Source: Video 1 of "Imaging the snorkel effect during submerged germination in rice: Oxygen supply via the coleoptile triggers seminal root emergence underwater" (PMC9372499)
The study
The authors germinate rice seeds (Oryza sativa cv. Nipponbare) underwater and follow shoot and root development together with oxygen around the seed. Tissues they track include the coleoptile (the first shoot tissue to elongate) and the seminal root.

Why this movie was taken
It compares germination under two controlled atmospheres. Seeds were fixed with Vaseline to the wall of a clear container, in the dark at 26°C, and covered to 10 mm above the seeds with stagnant, deoxygenated nutrient solution containing 0.1% agar. The enclosed air space was flushed continuously with air (normoxic, left, two seeds) or N2 gas (anoxic, right, two seeds). A line at the left marks the water level. Images come from a vertical flatbed scanner and are shown in greyscale; there is no fluorescent marker and oxygen is not imaged here. Scans were taken every 20 min; the printed clock runs from 0 to 110 hours over 56 frames, so about 2 h per frame if evenly spaced. The clock is probably time after imbibition. Scale bar 10 mm.

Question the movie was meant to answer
Does the atmosphere above the water affect the growth of the submerged seeds' shoots and roots, and if so, how and when?

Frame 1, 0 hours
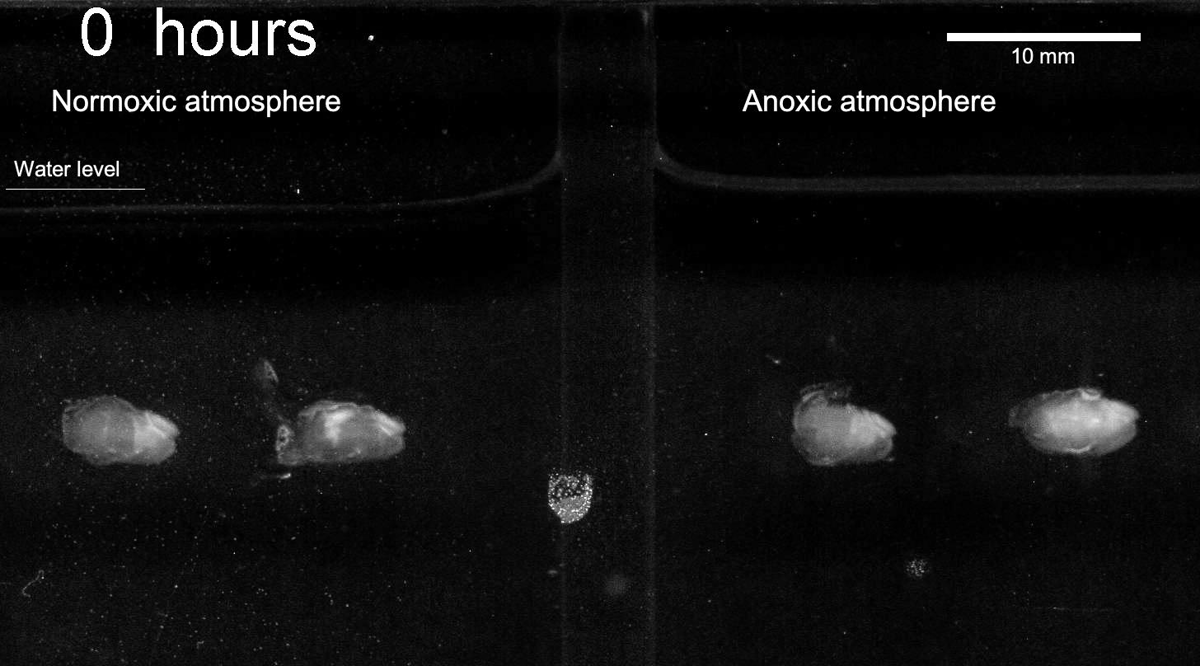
Each grain is a starchy endosperm with a small embryo at one end, and the embryo carries a coleoptile sheathing the shoot and a seminal root primed to emerge. As a rice seed takes up water, its embryo restarts metabolism, and the scutellum and aleurone release amylases that turn starch into sugar. With oxygen, mitochondria extract most of the ATP from that sugar. Without it, rice falls back on glycolysis and ethanol fermentation, a low yield that in other work supports coleoptile elongation but very little root growth.

The experiment asks whether the gas above the water reaches this choice. The solution starts deoxygenated and the agar suppresses convection, so oxygen must diffuse slowly through about 10 mm of liquid, or travel down a shoot that grows up to the air. Under N2 neither route supplies any.

At this moment all four embryos are still enclosed: the grains are compact, roughly 6 mm long, with no coleoptile or root projecting, and the two chambers look equivalent. The faint material around some grains is probably Vaseline rather than tissue. Imbibition and early metabolism may be under way, but reflected light cannot show them, so this is the shared baseline.

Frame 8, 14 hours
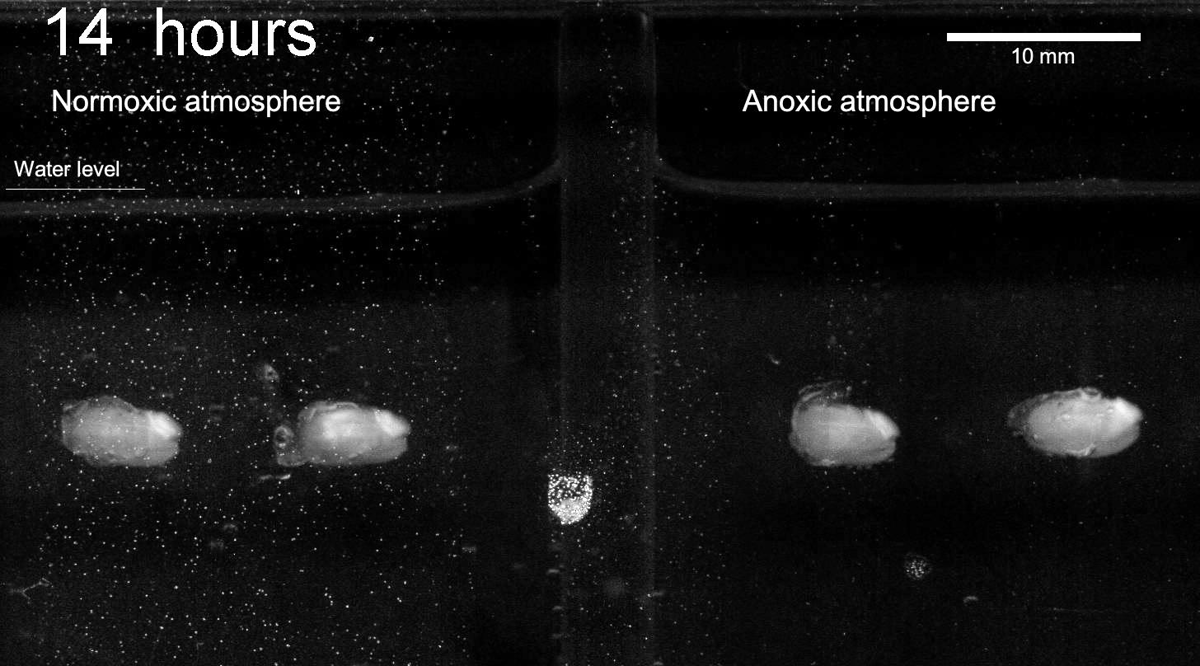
All four grains are taking up water, and none has yet germinated visibly. Each lengthens by only about 0.2 mm, toward the embryo end. The patchy endosperm becomes more evenly bright in the first few hours, and the embryo then stands out as a pale, opaque patch. Water is probably filling the starchy tissue and plumping the embryo. Dry starch and protein draw water in physically, so this step needs no respiration, which fits the similar changes under air and N2.

The later hours bring little further change, as expected in the lag before growth, when seeds typically repair membranes and mitochondria, make new proteins and begin mobilising reserves. None of that is visible here. Diffusion across 10 mm of still water takes roughly 6 to 7 hours, so some oxygen may already be reaching the normoxic embryos. If so, it has not yet produced a clear difference: no coleoptile or root projects in either chamber.

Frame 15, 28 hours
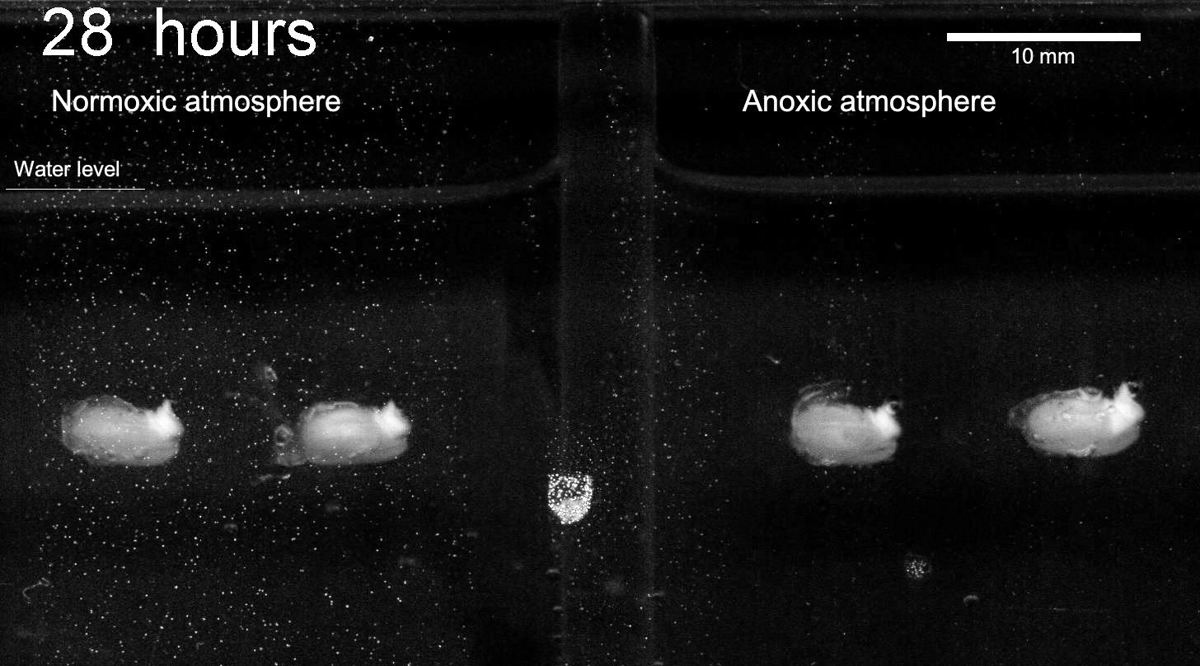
The embryos have now germinated in both chambers, and the shoot is leading. One N2 embryo starts to bulge through its covering layers first, by about 16 hours; the other three follow between about 18 and 24 hours. By 28 hours each grain carries a blunt, upward point roughly 0.3-0.9 mm high, most likely the coleoptile. Its cells are probably elongating: sugars and other solutes draw in water, and turgor stretches loosened walls, which costs less ATP than building new cells.

The earliest and tallest point belongs to an N2 embryo, while the other N2 embryo is about as early as those under air but the shortest, so seed-to-seed spread is larger than any difference between chambers. Emergence therefore does not need oxygen from the atmosphere above. Fermentation of embryo and endosperm sugars probably pays for it, perhaps helped early on by residual oxygen in the tissue. No clear seminal root projects from any grain, so the oxygen-dependent choice between shoot and root growth is not yet visible.

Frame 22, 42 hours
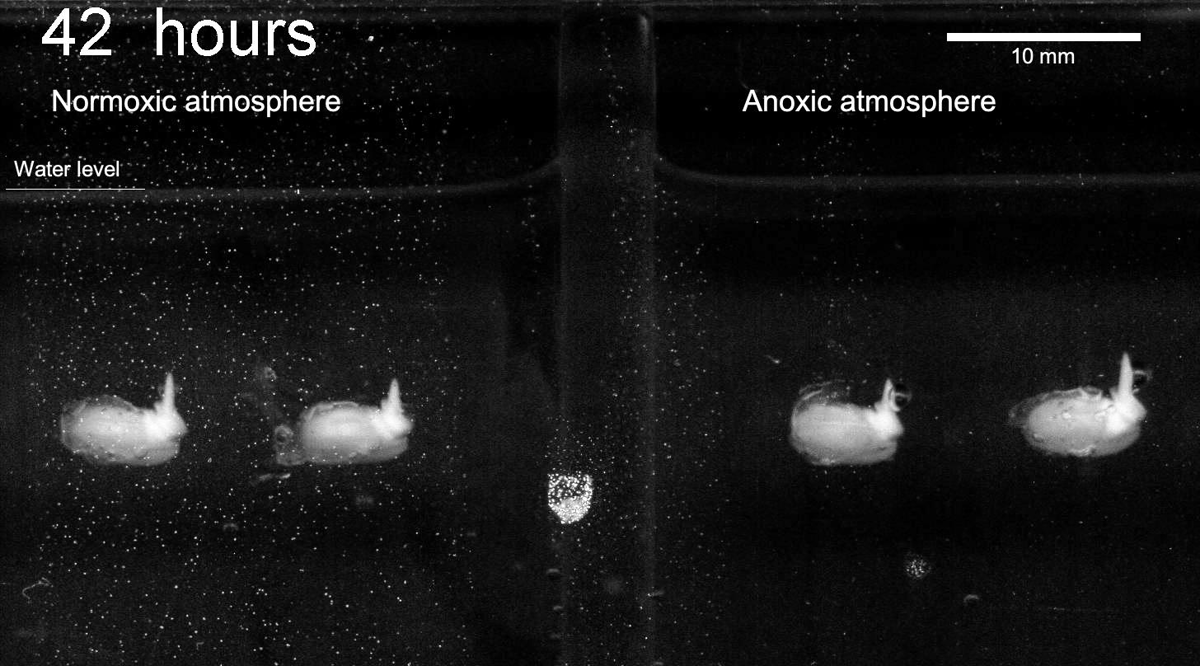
All four embryos are now committing growth to the shoot. Each blunt point has become a slender, tapering spike about 1.5-2.5 mm tall, which strengthens its identification as the coleoptile. Its tip rises 1.1-1.6 mm over 14 hours, slowly at first and then at just over 0.1 mm per hour in the best-resolved normoxic seedling. The spike lengthens far more than it thickens, so its cells are probably elongating, with turgor stretching walls that yield mainly lengthwise.

The N2 coleoptiles keep pace: their gains overlap those under air, and one of them is the tallest. Shoot growth at this stage is therefore not visibly limited by the atmosphere. In other work, anoxic rice sustains it with sugar from starch, amylases such as RAmy3D, and ethanol fermentation.

Still no seminal root is clear in either chamber. Even the normoxic shoots remain about 9 mm underwater, with no direct contact with air, so any oxygen from above must still diffuse through the solution.

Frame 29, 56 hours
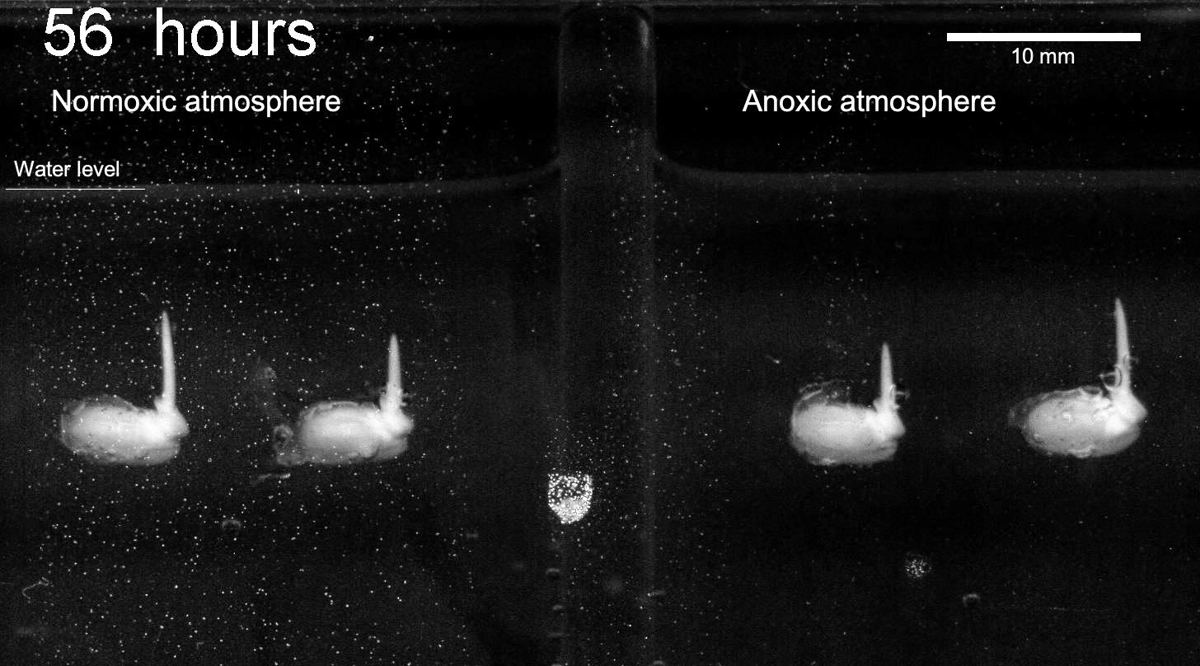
All four seedlings are still investing in the coleoptile, which has entered a faster phase of elongation. The tips rise about 3.2 and 2.4 mm under air and 1.9 and 2.9 mm under N2, roughly twice the previous interval's gain. The best-resolved normoxic coleoptile speeds up from about 0.18 to 0.25 mm per hour after 48 hours. The shafts stay slender, so cells are probably still lengthening by turgor, supplied with sugar from endosperm starch.

The ranges overlap, and the two seeds within each chamber differ as much as the chambers do. The atmosphere therefore has no clear effect on the shoot yet. Any oxygen reaching the normoxic embryos has not visibly altered growth, perhaps because little crosses the still solution.

No seminal root is evident on any grain. The leading normoxic tip remains about 6 mm underwater, so its coleoptile cannot yet act as a snorkel carrying air to the embryo.

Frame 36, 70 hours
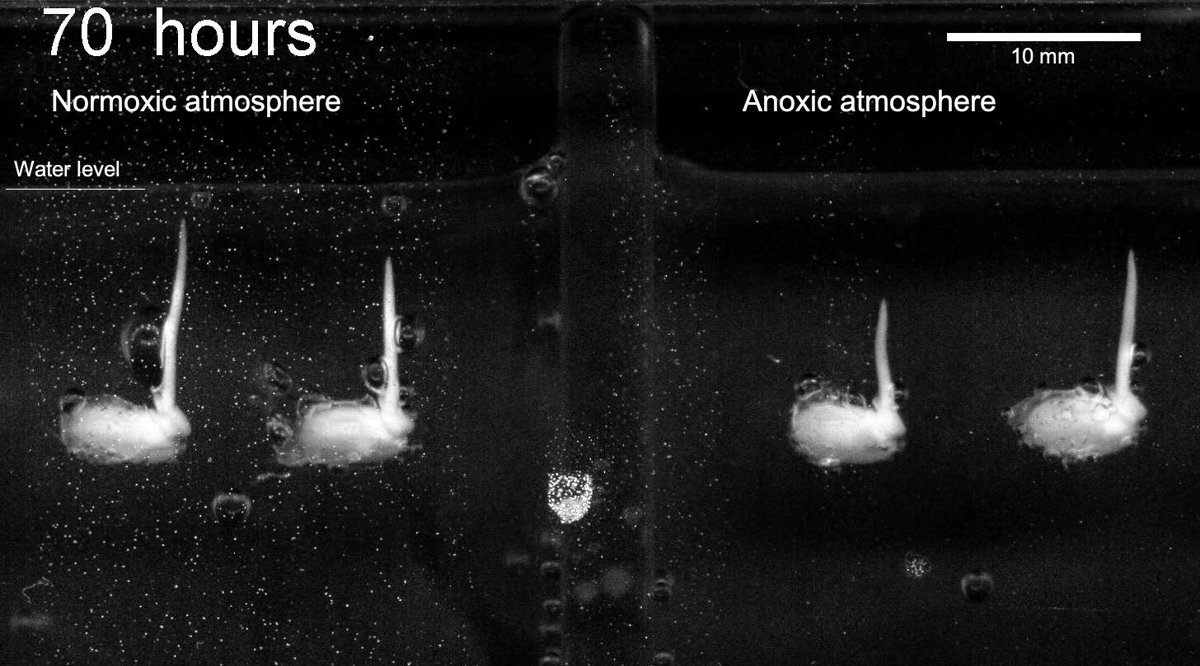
All four seedlings are still putting their growth into the coleoptile, and the two under air are now elongating faster than the two under N2. The normoxic tips rise about 4.7 and 3.9 mm, against 2.2 and 2.4 mm under N2, where the shoots roughly hold their earlier pace. The leading normoxic shoot averages about 0.33 mm per hour and its tip is now 1.5-2 mm below the surface.

The cause is not settled. No shoot has reached air, so a snorkel cannot explain the gap. Oxygen dissolving into the upper solution is possible but a weak candidate: in the authors' oxygen-imaging movie of similar seedlings, from 80 hours on, most of the solution is nearly oxygen-free and oxygen falls steeply within the top few millimetres or less, a layer the leading tip has only just approached. Seed-to-seed timing could be enough: in the authors' companion movie, three of four coleoptiles kept under N2 rise 3.3-3.8 mm over these same hours. Steady growth under N2 fits continued fermentation.

Bubbles enlarge beside the shoots, but others form on bare walls, so they need not come from the seedlings. No seminal root is evident in either chamber.

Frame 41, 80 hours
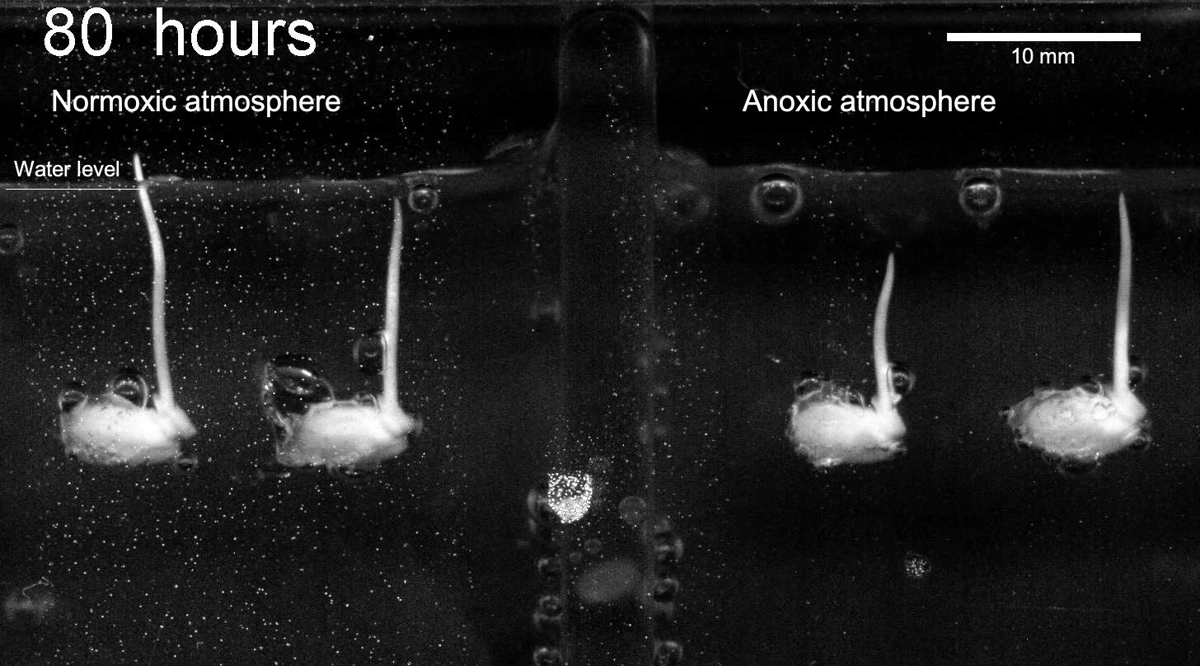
The leading shoot under air has now become a possible snorkel. Its coleoptile meets the surface at about 74-76 hours, and by 80 hours its leaning tip stands nearly 2 mm in air. Oxygen diffuses about 10,000 times faster in gas than in water, so gas spaces inside the coleoptile could now carry it quickly to the embryo. That flow cannot be seen here, but in the authors' oxygen-imaging movie a halo of oxygen appears along the coleoptile and around the embryo within a few hours of the tip reaching air.

The embryo of this seedling is already changing: its root end, rounded until about 76 hours, is drawn out into a short point by 80 hours, possibly the root or its coleorhiza sheath starting to push out. No other embryo does this yet.

The second normoxic coleoptile remains just submerged. The two under air rise about 3.3 and 3.0 mm, close to their earlier hourly rates, while those under N2 speed up and rise about 2.4 and 3.0 mm. Shoot elongation is therefore nearly comparable in the two chambers, probably with fermentation still paying for much of it.

The taller N2 coleoptile is about 1 mm from the surface, but the gas there offers no oxygen. Root growth after each shoot emerges would be the stronger test.

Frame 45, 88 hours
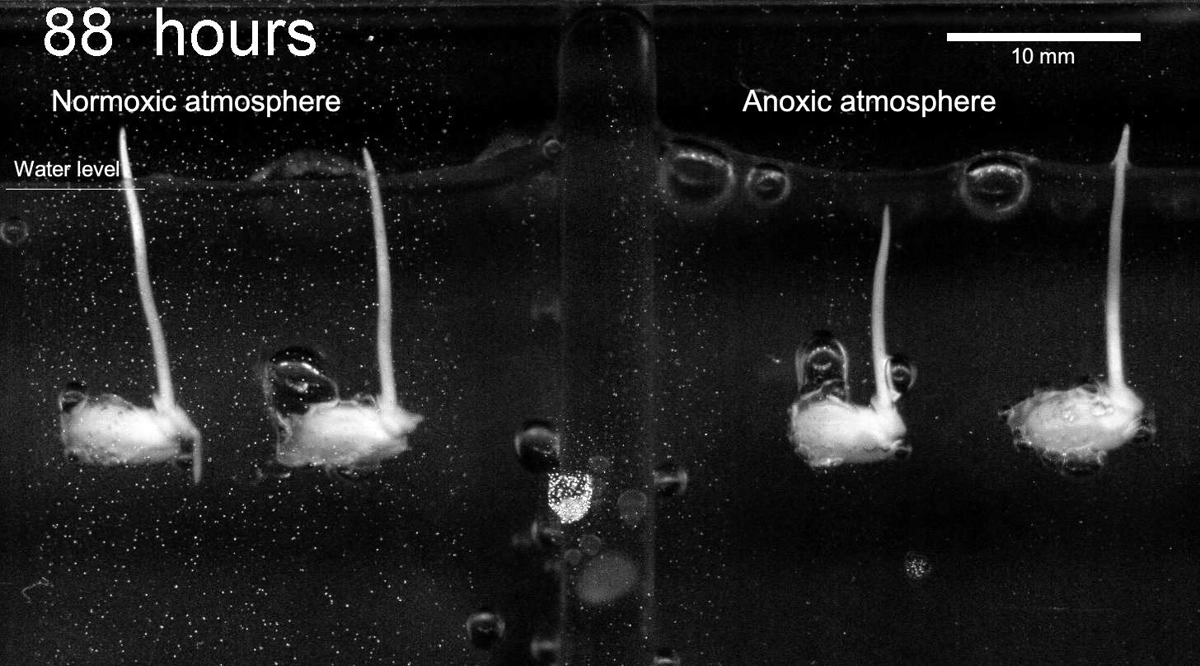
The leading seedling under air has switched from shoot-only growth to root growth, the response expected if its coleoptile now works as a snorkel. The point on its embryo becomes an unmistakable seminal root by about 82 hours, some 6-8 hours after the tip met the surface. The root then turns downward, probably by gravitropism, with its tip descending about 0.4 mm per hour. Its coleoptile meanwhile gains only about 1.4 mm, half its earlier rate, perhaps because oxygen ends the submergence response.

The second normoxic coleoptile emerges at about 82-84 hours, slows soon afterwards, and a short point, possibly its root, projects by 88 hours. The order suggests that air contact triggers root growth.

The taller N2 coleoptile also emerges, at about 84-86 hours, but it has no root and is elongating fastest (about 3.6 mm). Leaving the water, which would also let trapped ethylene escape, has therefore not slowed this shoot. Emergence alone may not suffice for a root either, though it has had only a few hours; the shorter N2 shoot remains submerged and rootless.

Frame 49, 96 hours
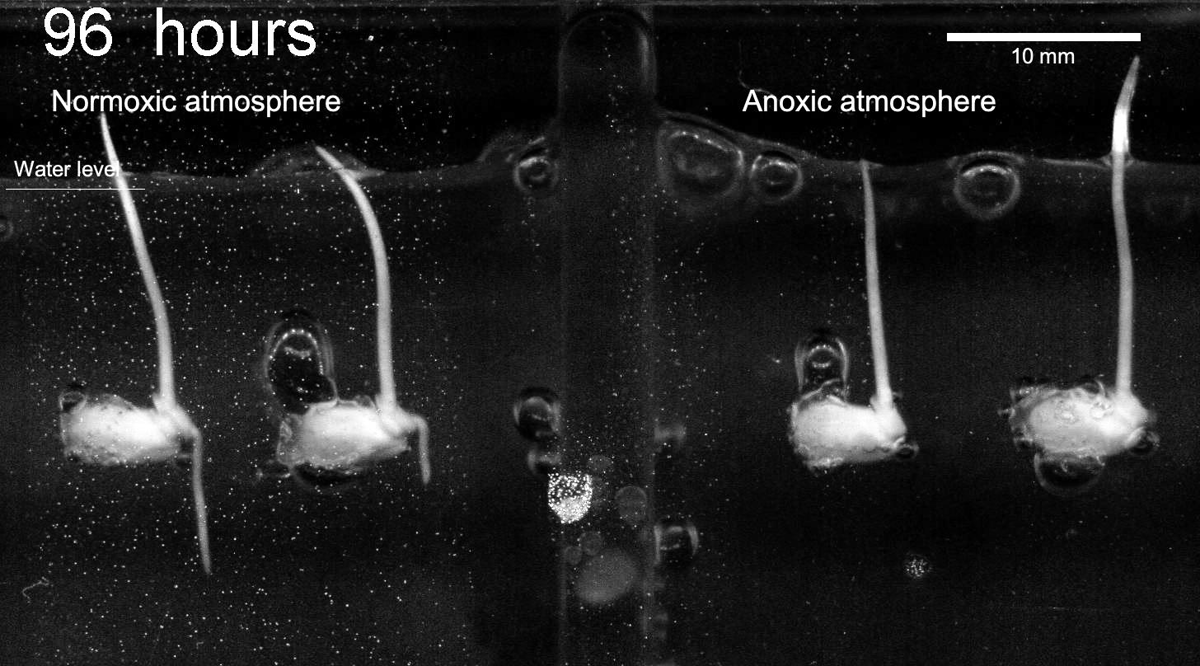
Both seedlings under air are now building roots while their coleoptiles slow, so the switch seen in the leader has repeated. The leading seminal root extends about 4.7 mm, near 0.6 mm per hour, faster than before. The second seedling's short point is confirmed as a root: it grows sideways, bends down by 92 hours and gains roughly 3 mm, as expected of gravitropism. Their coleoptiles each lengthen by only about 1 mm. Air reaching the embryo probably restores the respiration that cell division and root wall building need. The second coleoptile also bends sharply, for an unclear reason.

The taller N2 seedling is the key comparison. Its coleoptile has stood in the gas for 10-12 hours, longer than either normoxic seedling needed to show a root, yet it remains rootless and elongates another 3.5 mm. Emergence alone therefore seems insufficient, and oxygen is the likely trigger, though this rests on one seedling. The shorter N2 coleoptile, still rootless, only now reaches the surface.

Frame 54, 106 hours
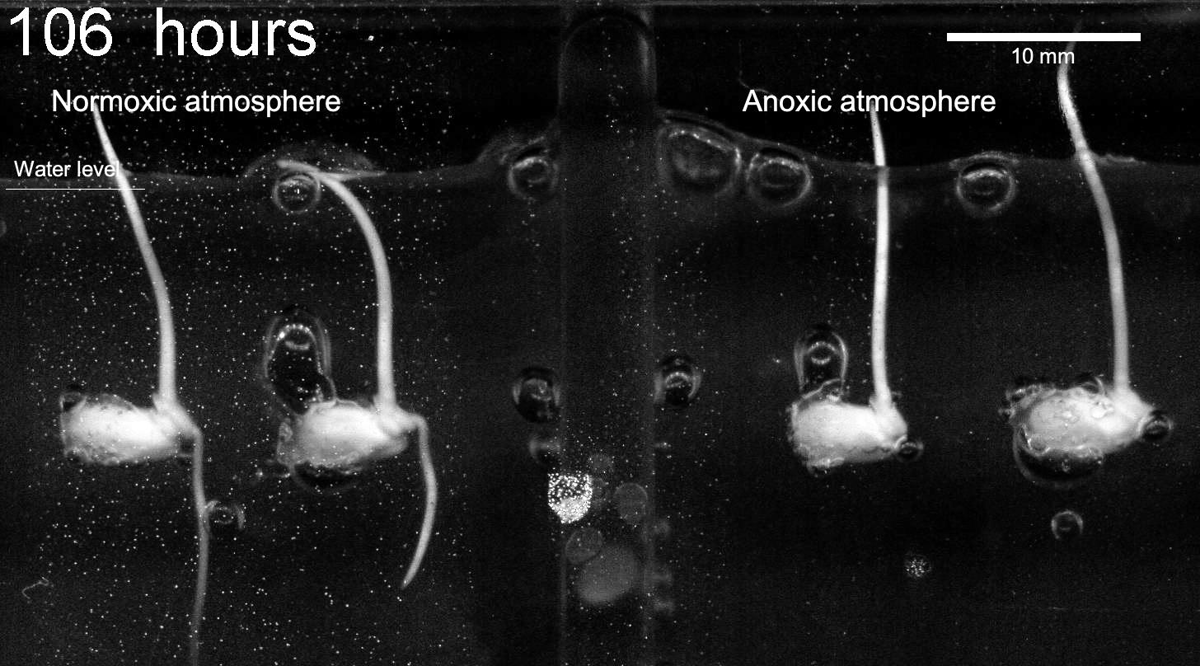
The oxygen explanation now rests on both N2 seedlings. The shorter coleoptile has stood in the gas for about 8-10 hours, and the taller for 20-22, yet neither grain carries an elongated root. The shorter one's embryo end is unchanged; the taller's has only begun to draw out by about 0.5 mm above a bubble, too little to identify. Both normoxic seedlings rooted within about 8 hours of emergence. Reaching a gas phase is therefore not enough for prompt root growth; the gas apparently must contain oxygen.

Both normoxic roots keep growing. The leader descends at about 0.6 mm per hour and leaves the view by about 104 hours; the second speeds up to roughly 0.55 mm per hour. They grow away from the surface, so oxygen is probably moving down through gas spaces in the seedling to the dividing root tip. Their coleoptiles gain only about 0.6-1 mm. The second now lies along the surface, but its continued root growth suggests it still takes in air.

The shorter N2 coleoptile extends about 2.7 mm, so fermentation probably still powers shoot elongation. The taller seems to slow, perhaps as sugar supply limits it, although the scale label obscures its tip.

